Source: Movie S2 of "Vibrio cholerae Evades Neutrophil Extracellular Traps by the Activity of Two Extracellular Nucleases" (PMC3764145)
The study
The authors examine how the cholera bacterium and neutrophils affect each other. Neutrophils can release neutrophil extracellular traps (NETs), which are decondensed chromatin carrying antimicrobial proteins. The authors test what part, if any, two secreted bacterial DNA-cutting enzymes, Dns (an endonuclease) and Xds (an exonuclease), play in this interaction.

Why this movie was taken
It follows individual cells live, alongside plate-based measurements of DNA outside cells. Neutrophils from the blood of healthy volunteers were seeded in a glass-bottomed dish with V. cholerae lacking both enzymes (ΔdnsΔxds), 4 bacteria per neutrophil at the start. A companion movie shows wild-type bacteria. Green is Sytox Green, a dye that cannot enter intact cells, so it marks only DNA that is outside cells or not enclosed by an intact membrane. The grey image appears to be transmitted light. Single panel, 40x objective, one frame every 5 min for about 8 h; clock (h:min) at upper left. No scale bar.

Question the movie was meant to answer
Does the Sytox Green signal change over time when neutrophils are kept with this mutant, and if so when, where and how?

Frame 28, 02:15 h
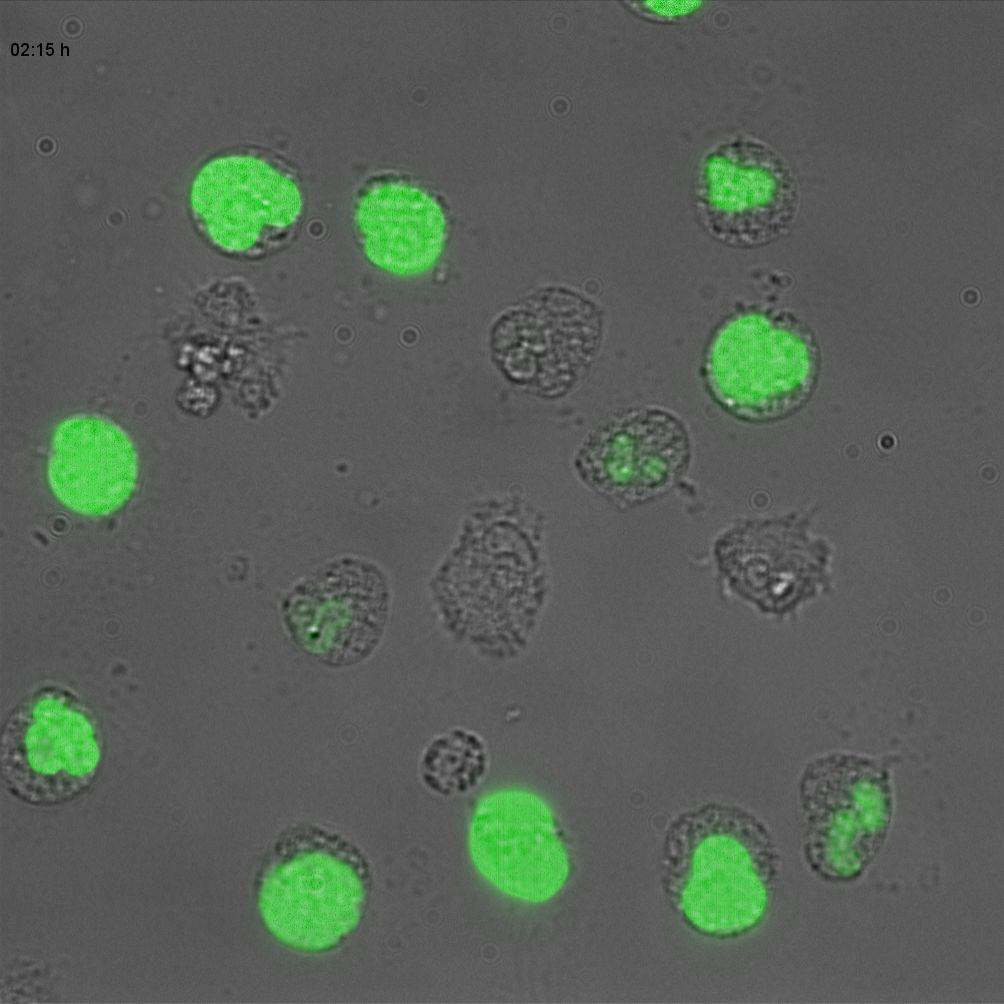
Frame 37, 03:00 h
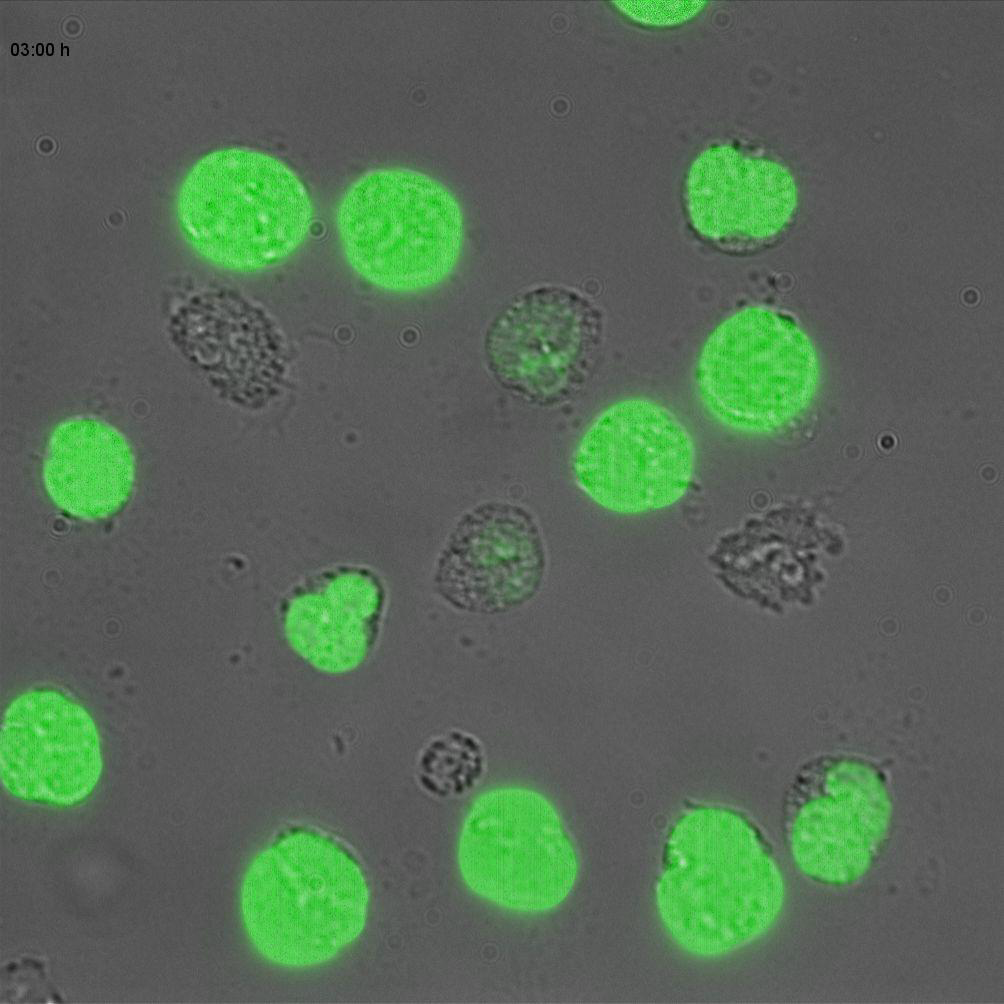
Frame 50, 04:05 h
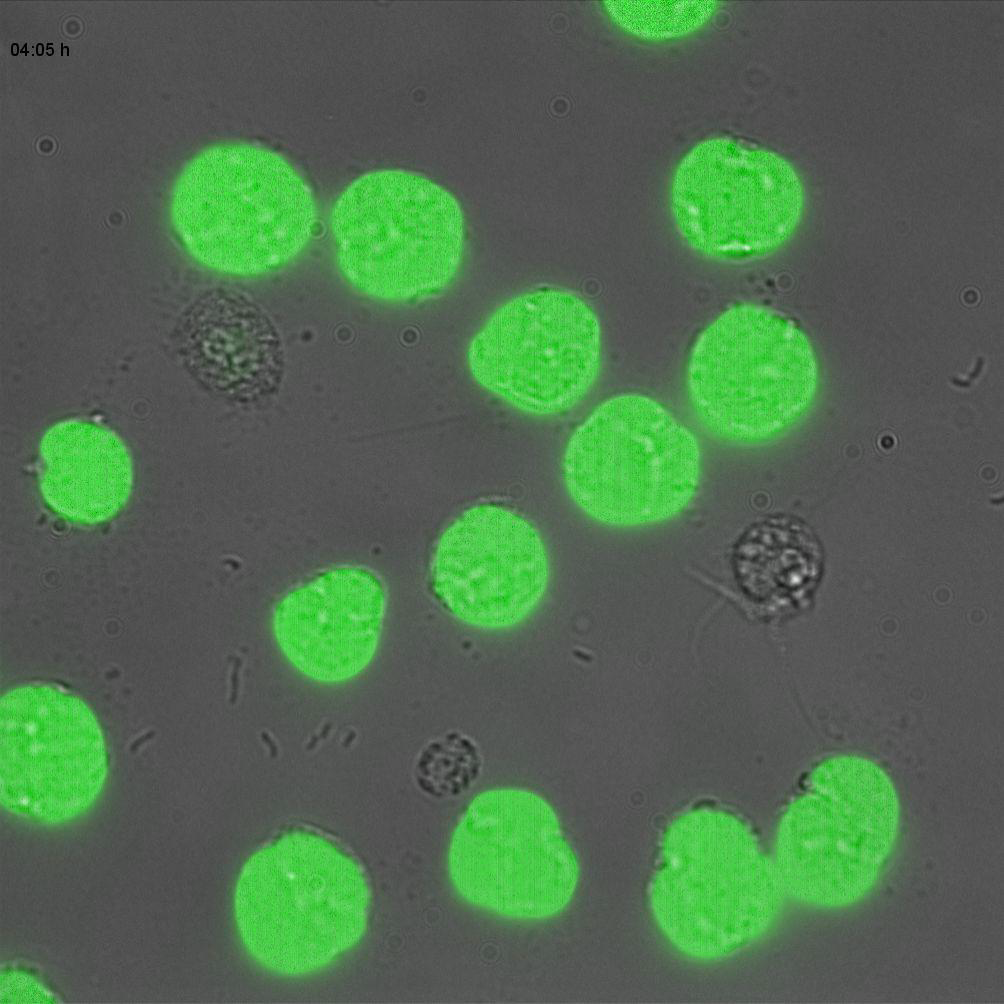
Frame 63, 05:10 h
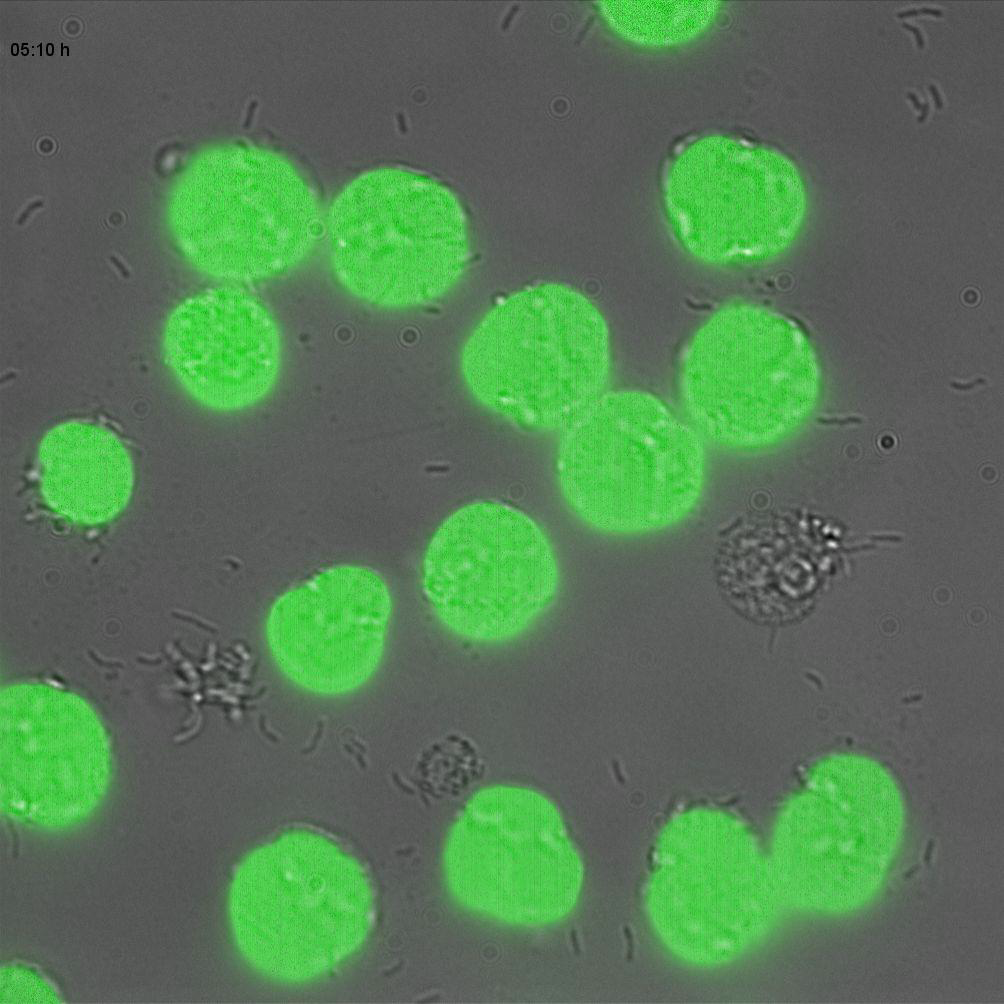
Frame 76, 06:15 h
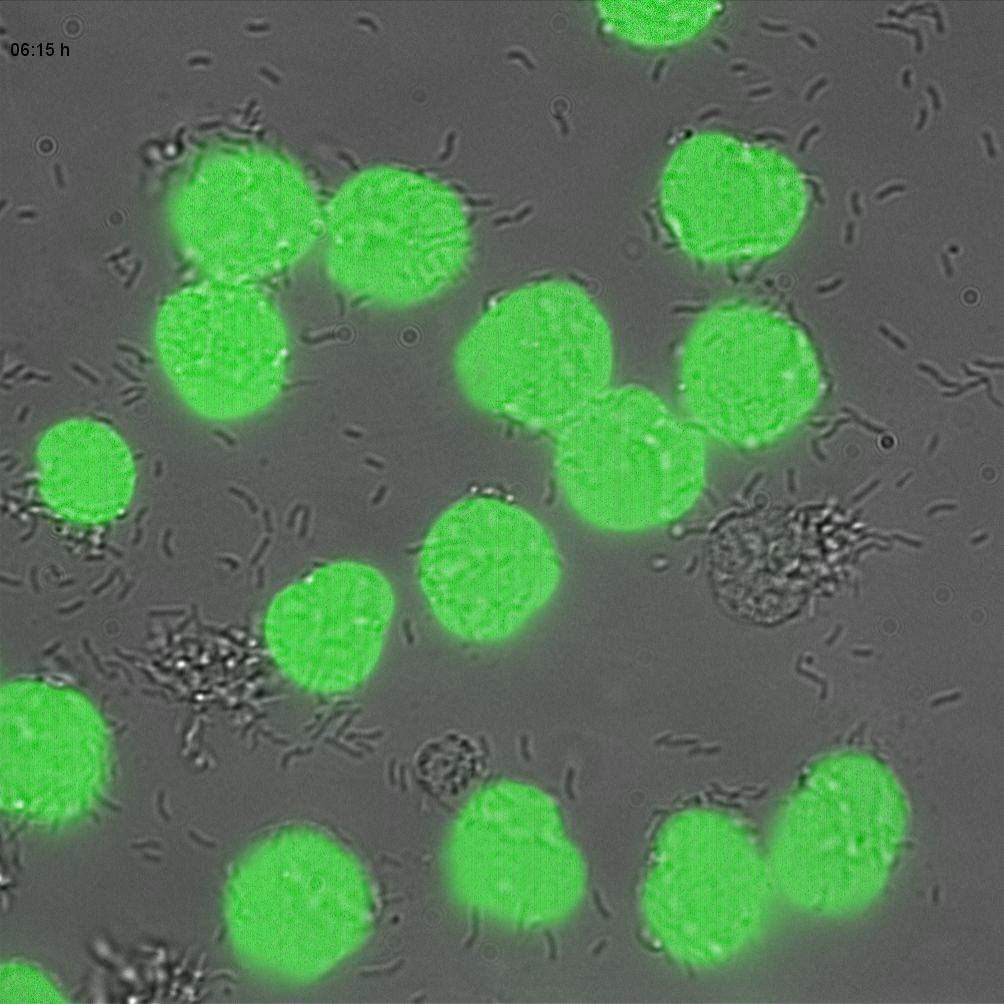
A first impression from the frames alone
A neutrophil that already leaks Sytox still changes shape, then stays dim for over an hour before flooding. Frames: faint Sytox appears inside this cell from about 03:45 while its nucleus is still lobed. At 03:55 it is still irregular and protruding. It then rounds, loses its nuclear outline by about 04:25, stays dim until 05:00 and fills brightly at 05:05. Established knowledge: Sytox Green is normally read as a marker of dead cells, and neutrophils can repair small membrane lesions. Inference: a cell with a small leak can keep its cytoskeleton working, so first Sytox signal and death may be separate events here. A sublethal pore, perhaps from a bacterial toxin, could start the nuclear changes rather than result from them.

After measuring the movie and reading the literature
Neutrophil admits faint dye long before flooding
One neutrophil of 16 followed with cholera bacteria shows a faint death-dye signal in its nucleus, then pushes out and pulls back an edge, loses its nuclear outline and stays dim for about another 40 minutes before the dye suddenly floods in.

What cannot be tested comes first: there is no membrane, actin or calcium marker, no uninfected or cytolysin-mutant movie, and one frame every 5 min. The cause of the dye entry is therefore open, and the full sequence is seen in 1 of 16 cells.

What is there. The neutrophil below the upper-left pair was motile and unstained for over two and a half hours. From about 03:05 a faint green signal builds inside it and by 03:35 it has the outline of the nucleus. Between 03:45 and 04:00, with the nucleus at 11-13 display units against 0-2 outside, a pointed edge goes out and comes back. The mask puts this at 26 pixels out and 32 back, but the same mask errs by as much at frame 43, so the pictures carry this claim. The cell then rounds. By about 04:25 the nuclear outline is gone and the dim signal spreads: peak down from 20 to about 11, cell median up from 3 to 8. At 05:05 it floods to 141 in one interval. The first reader's description holds.

What could fake it. Glare does not follow a nucleus, and a motile neighbour shows no nuclear green. A focus and illumination reset at frame 50 makes part of the brightening there optical; the onset, the protrusion and the flood are not tied to it.

Does it repeat. Of three wild-type cells examined, one stays dim for 75-80 min and then floods in one interval, one has a shorter dim phase and one has almost none. None shows a protrusion after dye entry. The dim-then-flood part does not need the nucleases. Other cells in the main movie mostly brighten more gradually, and the other late cell, Q, takes about 20 min.

What it means. In this cell first Sytox signal and barrier loss are separate events, and shape activity continues between them. That part of the interpretation is supported. The order fits published NET stages. Repair, viability and a toxin pore as the trigger are untested. A pore is plausible because deleting the cytolysin gene halves DNA release in the plate assay, yet this toxin gave little prompt dye entry in epithelial cells. Protrusion after dye entry is mildly unexpected, since actin loss is reported as the earliest step, but n is 1.

The source paper does not mention or plot this; Fig 3B skips the interval. It is real, largely expected, and useful mainly as a caution that faint Sytox is not the moment of lysis.

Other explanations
1. Sublethal bacterial toxin pore that starts the nuclear changes (about 0.15; could lie upstream of the main explanation). For: DNA release is halved when hlyA is also deleted, MOI 40, population assay. Against: V. cholerae cytolysin gave little prompt propidium entry in epithelial cells, with integrity lost progressively. Untested in this movie.
2. Slow uptake across an essentially intact membrane, or endocytosis (about 0.15). For: very low signal in a shape-changing cell. Against: cell Q under the same dye and light shows no nuclear green while motile; no puncta seen. One control cell only.
3. Glare or autofluorescence (under 0.05). Against: nuclear shape, low ring, and the isolated wild-type cell with zero background.
4. Passive collapse explaining the f47-48 shape (about 0.15). Against: the edge goes out and comes back in the pictures. For: no actin label, n=1, mask error of similar size at f43.
5. Optical step (true in part): the rise at f50 coincides with a focus/illumination reset; onset, protrusion and f62 flood do not.

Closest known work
Nearest opened: PMC10285529 (Trapalyzer, passages): says the plasma membrane gradually becomes permeable so that impermeant markers enter, and ruptures last; E. coli-treated neutrophils vary widely in Sytox Green. Same: graded dye entry before rupture. Left as new: one cell followed in time, with V. cholerae, that protrudes after faint dye entry (n=1).
PMC6138659 (Neubert 2018, passages): chromatin swelling, rounding, then rupture; cytoskeleton needed early, lost later. Same order; PMA, LPS or ionophore.
PMC7502743 (Thiam et al. reply, opened): actin disassembly precedes the other events they scored, so a protrusion after dye entry is mildly unexpected. Their primary paper PMC7132277 and review PMC8499668 could not be opened, so earlier reports of the same thing there are not excluded.
PMC5423591 (passages): ionomycin gives pores and propidium-positive cells before DNA leaves; PMA gives nuclear swelling first.
PMC11984736 (passages): P. aeruginosa ExoS, proposed pores, calcium entry and chromatin in the cytosol; another bacterium, mouse cells.
PMC5312083 (passages): V. cholerae cytolysin on epithelial cells, progressive integrity loss.

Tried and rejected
Glare and autofluorescence tested and rejected. Lag from p95>5 to >60 at fixed positions gave 5-30 min in all 16 cells, including 5 min for the index cell; it runs against a long dim phase but its fixed circle missed the index nucleus, whose tracked mask gives about two hours. Because of that flaw I cannot say how many of the other 15 cells had a long dim phase. The joint rise of several cells at f25 was rejected as biology (reset). The mask outlier at f43 is not a protrusion in the pictures. Red contour fragments around dim cells in a check are plotting artefacts. Cells B (f16-17), H (f12) and P (f20-24) look faintly stained before full rounding, but 0-3 units is too near the compression floor to count. The two-modes claim of the first draft was narrowed because of cell Q.

